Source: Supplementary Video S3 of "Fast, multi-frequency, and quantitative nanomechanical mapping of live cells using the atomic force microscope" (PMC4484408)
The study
The authors develop a faster atomic force microscopy (AFM) method, using mean cantilever deflection as feedback, to map mechanical properties of live cells in culture medium. They apply it to MDA-MB-231 human breast cancer cells expressing Syk-AQL-EGFP, a Syk kinase engineered to be blocked selectively by the drug 1-NM-PP1.

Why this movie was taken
It follows one such cell after addition of 1-NM-PP1 (5 µM), at 37 °C. By file order and caption it is the map of first-harmonic phase lag of the oscillating cantilever, a signal related to local mechanical properties; companion movies show other AFM channels, so the channel is not fully certain. This is not fluorescence: the black-purple-orange-yellow-white colours are false colour, with no colour scale in the frames. Single panel, raster-scanned line by line; images are about 90 s apart, with about 26 distinct images, each held for several video frames. No clock or scale bar is printed.

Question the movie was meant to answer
Does the phase-lag map of the cell, including its periphery, change over time after Syk is inhibited, and if so where and how soon?

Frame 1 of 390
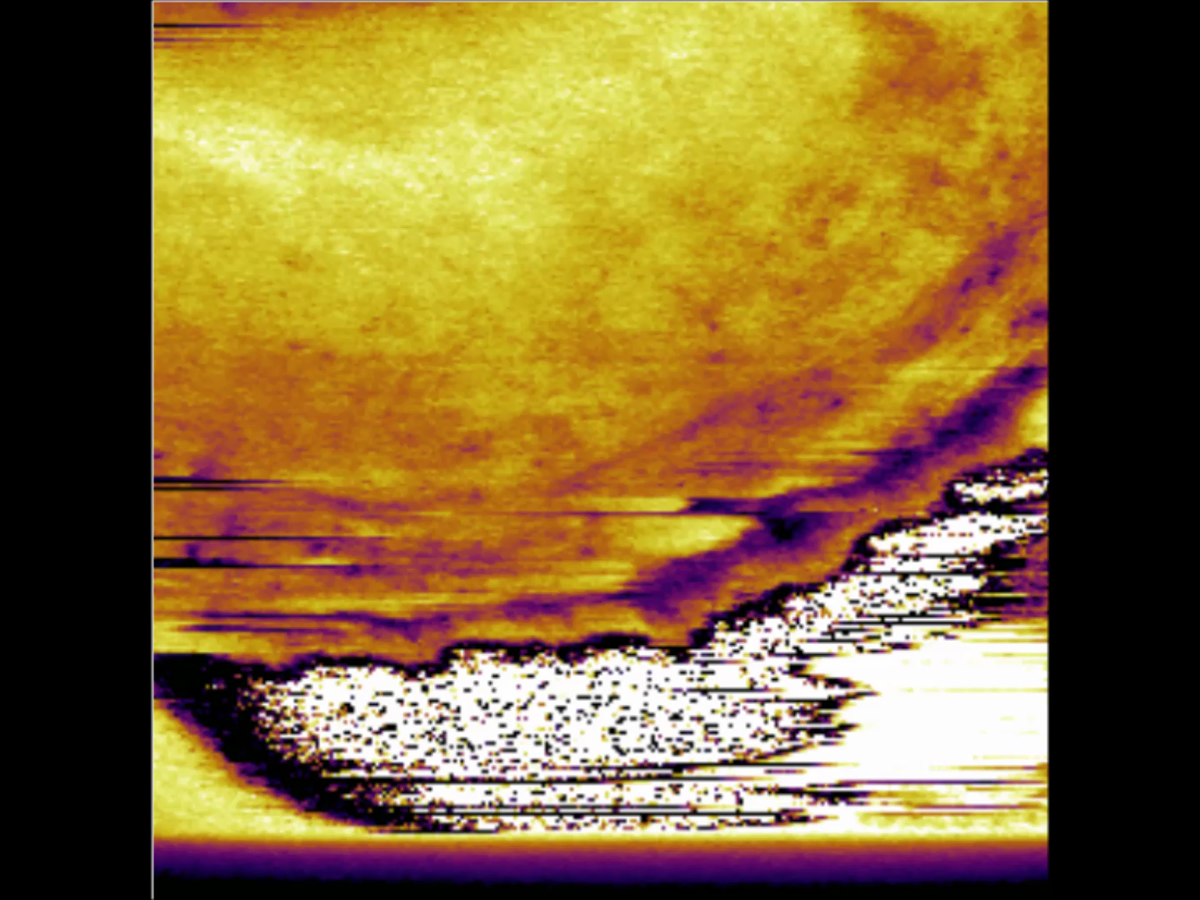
This is the margin of a living MDA-MB-231 breast cancer cell spread on a dish. A cell like this rests a thick body, filled with nucleus, organelles and fluid cytoplasm, on a thin actin-rich border anchored by integrin adhesions. Under the membrane, the actomyosin cortex bears much of the load when a tip presses in, and viscous flow through the meshwork makes the response lag. Syk is a tyrosine kinase that, in other work, can bind microtubules and other cytoskeleton-associated proteins (PMC6342444). The engineered Syk-AQL should be blocked selectively by 1-NM-PP1, so the movie asks whether losing its activity remodels this mechanical architecture.

The cell is well spread, with a continuous, slightly scalloped edge. Phase is highest in a broad inner zone and declines toward the margin, where the outer zone is divided into bands of contrasting phase running parallel to the edge. These are probably actin bundles or arcs, though ridges, thickness and the stiff dish beneath could also shape them. Outside the edge the speckled and saturated phase, most likely over bare substrate, is not cell mechanics. Without a scale, I cannot say which values mean stiffer or more viscous. Nothing marks this image as taken after the drug, so it may be the untreated baseline.

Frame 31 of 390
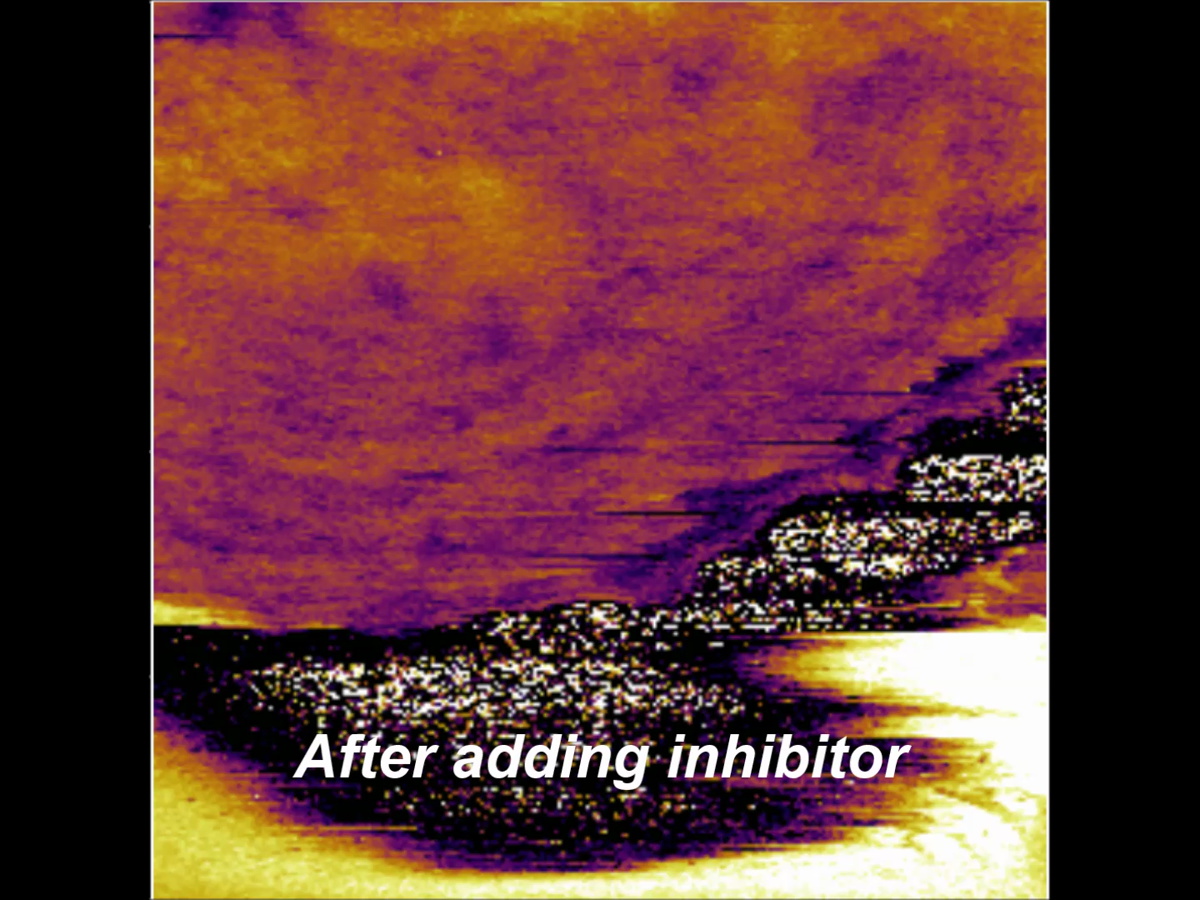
The cell's edge has drawn back along part of its margin, and the mechanical contrast between rim and body has weakened. This is the first image labelled as after inhibitor, so the previous one is the only untreated reference. The oblique stretch of edge has moved toward the cell body by roughly a tenth of the image width, while the flatter stretch moved less than half as far. A shift of the whole field could account for some of this, but not for such unequal movement. The bands just inside the edge are fainter and the bright patches between them are gone. Lost Syk activity may be loosening adhesions and letting actomyosin pull the rim inward as its bundles reorganise, but ordinary ruffling or disturbance from adding the drug could do the same. How long the drug had acted is not shown.

Phase also fell across the whole cell body. A body-wide cytoskeletal change is possible. The smooth signal at the near corner of the field beyond the cell fell too, though much less, so altered cantilever conditions may explain part of the drop but probably not all of it.

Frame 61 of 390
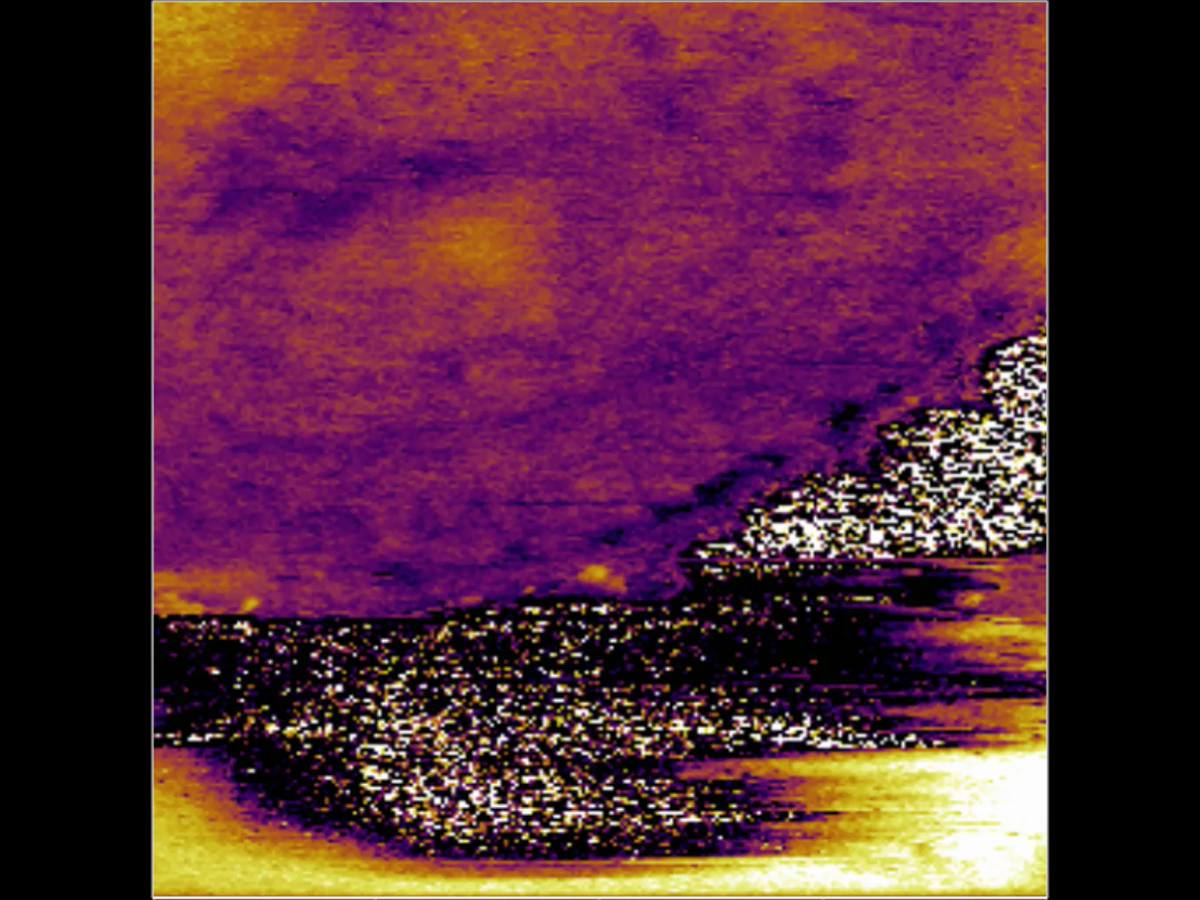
The cell's oblique margin is still pulling in, but less than half as far as in the previous step, so retraction is slowing rather than finished. One map separates these images, about 1.5 min if the stated spacing holds. The flatter stretch has barely moved, suggesting its adhesions still hold. Just inside the oblique edge, the low-phase strip has broken into separate patches in a line parallel to the border. Actomyosin bundles there may be shortening or coming apart between adhesion sites, though local height could also produce this pattern.

Phase has fallen again across most of the body, but unevenly: a low-phase band has appeared deep inside, a rounded patch beside it stays high, and the farthest corner of the body has risen. A single offset in the cantilever signal would not give this pattern, so regional changes in cortex or underlying organelles probably contribute. Their link to Syk remains unproven without a matched untreated cell.

The speckle beyond the edge carries no information about the cell, because the rigid dish almost stops the tip's oscillation and leaves its phase undefined.

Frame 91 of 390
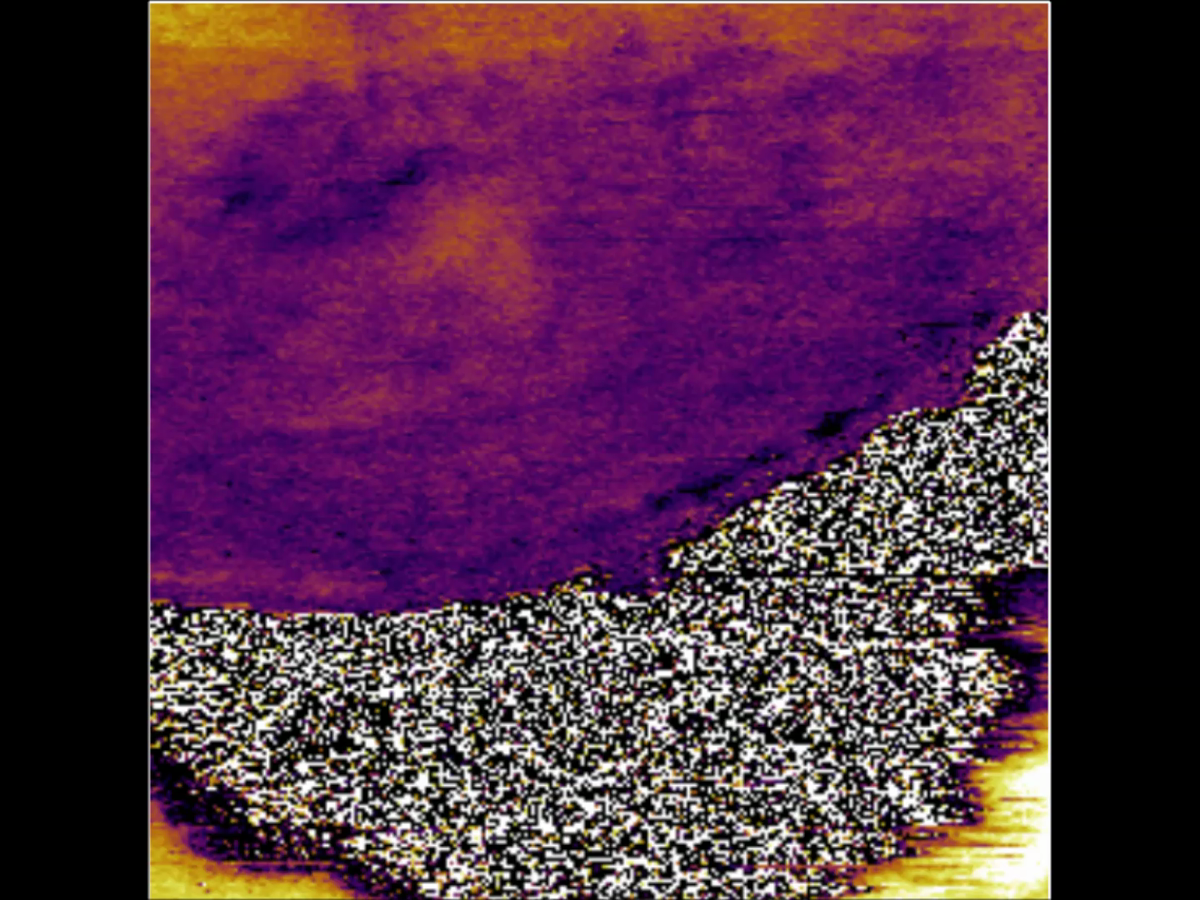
The cell's retraction has nearly paused: the oblique margin drew in by less than 2% of the image width and the flatter margin by less than 1%. The band and rounded patch deep in the body stayed almost in place, so the small movement of the oblique edge is probably fresh retraction rather than drift of the whole field. The flatter edge kept its position but lost most of its small high-phase spots, so fine structure along that fringe has changed while its adhesions probably still hold.

The low-phase patches near the oblique edge persist, but those nearest the corner have faded, consistent with continuing actin rearrangement rather than simple loss of bundles. Phase fell further through the middle of the cell, while the deepest visible region remained high and the rounded patch dimmed and spread. Cortical remodelling could produce this uneven fall, with a smaller part possibly from changing cantilever conditions. The stronger speckle over the dish does not test that, because phase there is undefined.

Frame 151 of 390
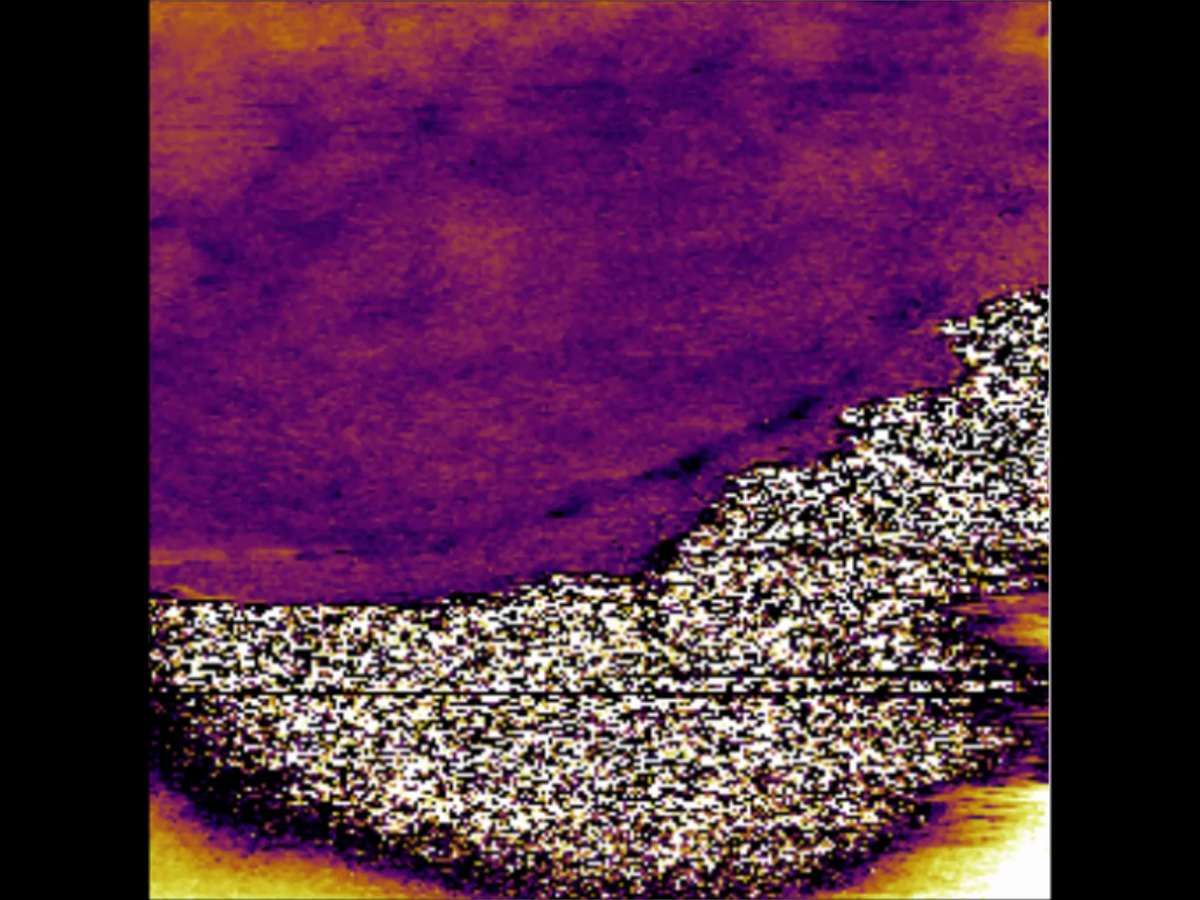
The cell's rim seems to be organising a line of low-phase structures that runs along both stretches of the border. Patches that were fading near the corner have reappeared and extended behind the flatter edge, so the earlier fading was not lasting loss. Behind the flatter stretch, this line has moved inward by roughly 2% of the image width relative to an edge that scarcely moved. Actin arcs, carried inward by myosin pull and retrograde flow, would probably produce this, but local ridges or thickness could too.

Over two maps (about 3 min if the stated spacing holds), the oblique margin crept inward and its notches became more step-like, perhaps because adhesions release unevenly. The deeper rounded patch stayed nearly in place, making simple drift less likely.

Deep in the body, the low-phase band has dispersed, the rounded patch has dimmed, and new low-phase areas have formed elsewhere. This suggests shifting cortex or organelles more than steady softening or stiffening, and neither change can yet be pinned on Syk.

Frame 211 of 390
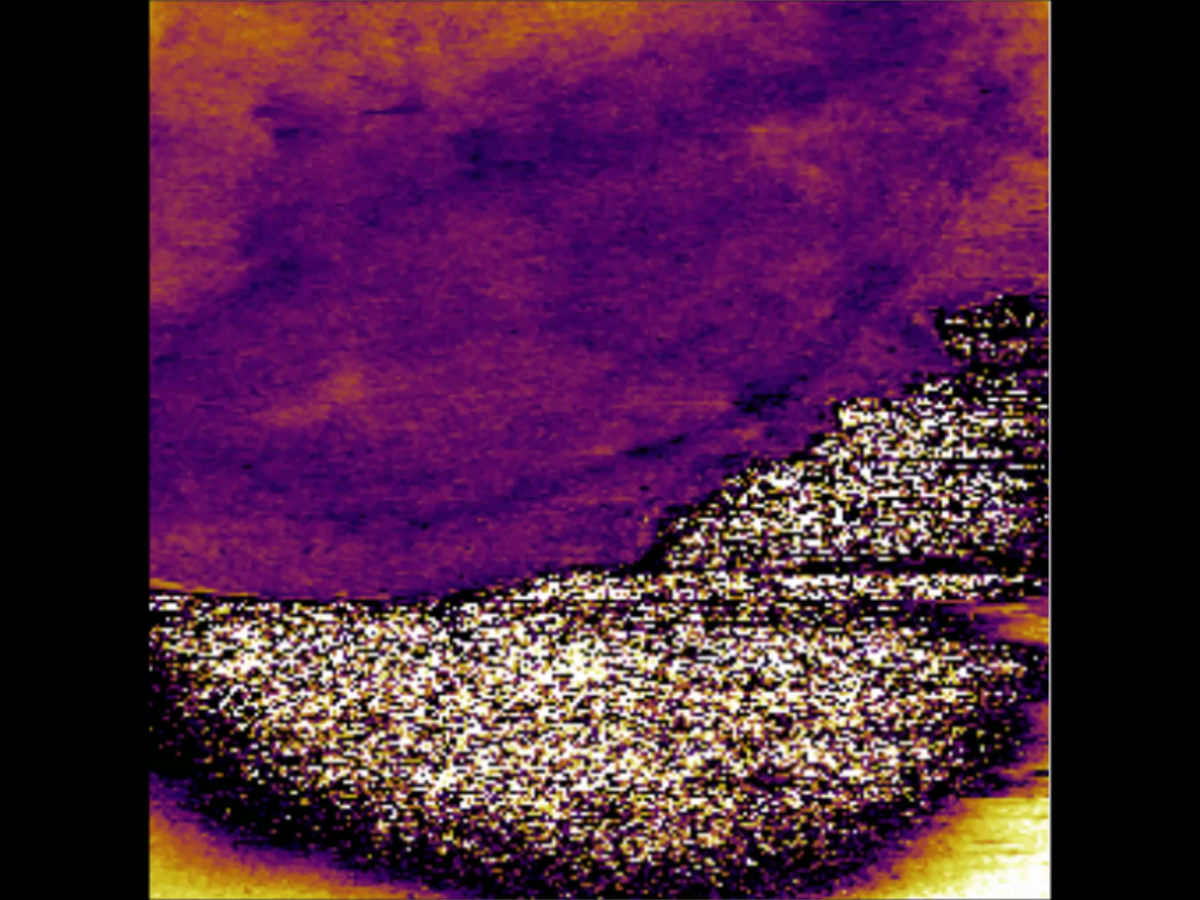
The cell keeps carrying its rim structures inward, faster than its edge retreats. Behind the flatter margin, the line of low-phase patches moved deeper by about another 2% of the image width over two maps (about 3 min if the stated spacing holds) while the edge stayed almost fixed, leaving a wider band between them. This strengthens the idea of actin arcs drawn inward by myosin pull and retrograde flow while the margin stays adhered, although height could contribute. In other cells, such arcs fuse as they flow inward and build thick contractile bundles (PMC4714978). One patch near the corner has faded, so these structures also turn over.

Along the oblique margin, small projections withdrew and the steps softened, probably as lagging adhesions let go. The fixed flatter edge shows that drift alone cannot explain the moving line behind it. Deeper in the body, the rounded patch has faded into its surroundings.

Phase has risen in part of the deepest region but fallen beside it, and a small high-phase patch has emerged nearer the flatter edge. The body-wide fall has therefore almost levelled off and given way to local change. Cortical or organelle rearrangement fits, but a specific Syk effect remains unproven.

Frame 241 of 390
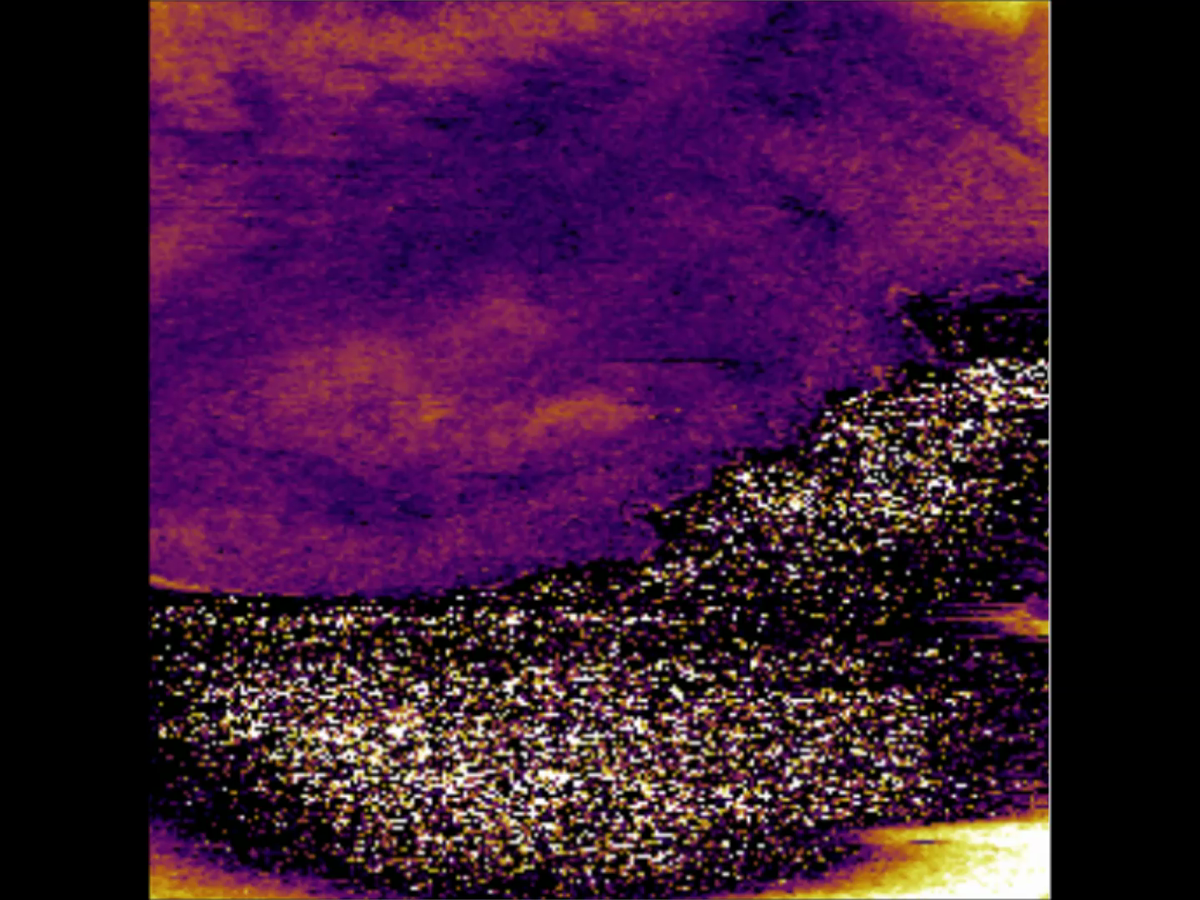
The cell's peripheral cytoplasm is reorganising into larger mechanical zones as the chain of low-phase structures along its oblique margin breaks up. In a single map (about 1.5 min if the stated spacing holds), the patches closest to that edge have largely gone. One low-phase streak now lies deeper and could be a displaced remnant or a new structure. Disassembly or merging of actin arcs would fit. Behind the flatter margin, the low-phase band persists and has moved inward by about another 1% of the image width, much the same pace as before, so the proposed arc flow continues there.

The small high-phase patch has broadened, and a second has appeared toward the corner. Cortical change, thickening or organelles moving beneath the membrane could each do this. Deeper in, phase has dropped again through much of the central body, the clearest fall since the early maps, while it has risen sharply at one far corner.

The oblique margin drew back more than in the last few maps, most clearly at its farthest notch, while the flatter edge held. The smooth off-cell signal fell as well, so altered cantilever conditions may contribute, but they would not produce these opposite local changes. A Syk effect remains unproven.

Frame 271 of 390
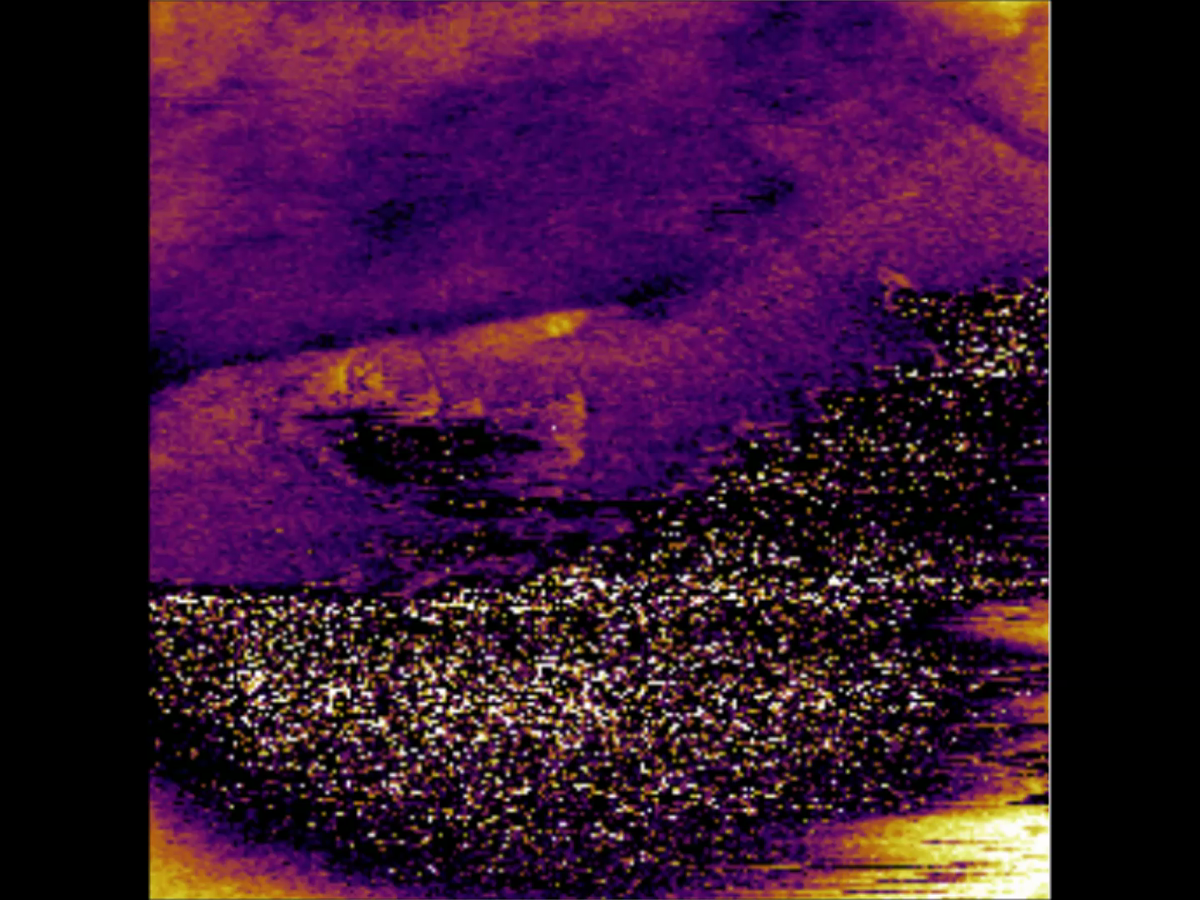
The cell's periphery behind the flatter margin abruptly separates from the body between one map and the next (about 1.5 min if the stated spacing holds), by far the largest change since the early retraction. A sharp low-phase line, edged by a high-phase strip, now divides the two. Between it and the edge, a patch gives the black, speckled signal seen over bare dish, and the rim toward the corner has broken into strips.

The lamella has probably opened a gap rather than merely thinned: actomyosin pulling thicker cytoplasm back while the outer adhesions hold would stretch the sheet between them. The edge farther from the corner and the notched oblique margin stayed largely in place, so drift cannot explain this. The strips follow scan lines, however, so the tip may be dragging or tearing fragile membrane.

The gap-like patch lies near the high-phase patches noted earlier, so those may have marked early thinning rather than thickening or organelles. Deeper phase changed only modestly. Weakened support after Syk inhibition is possible, but the timing does not prove it.

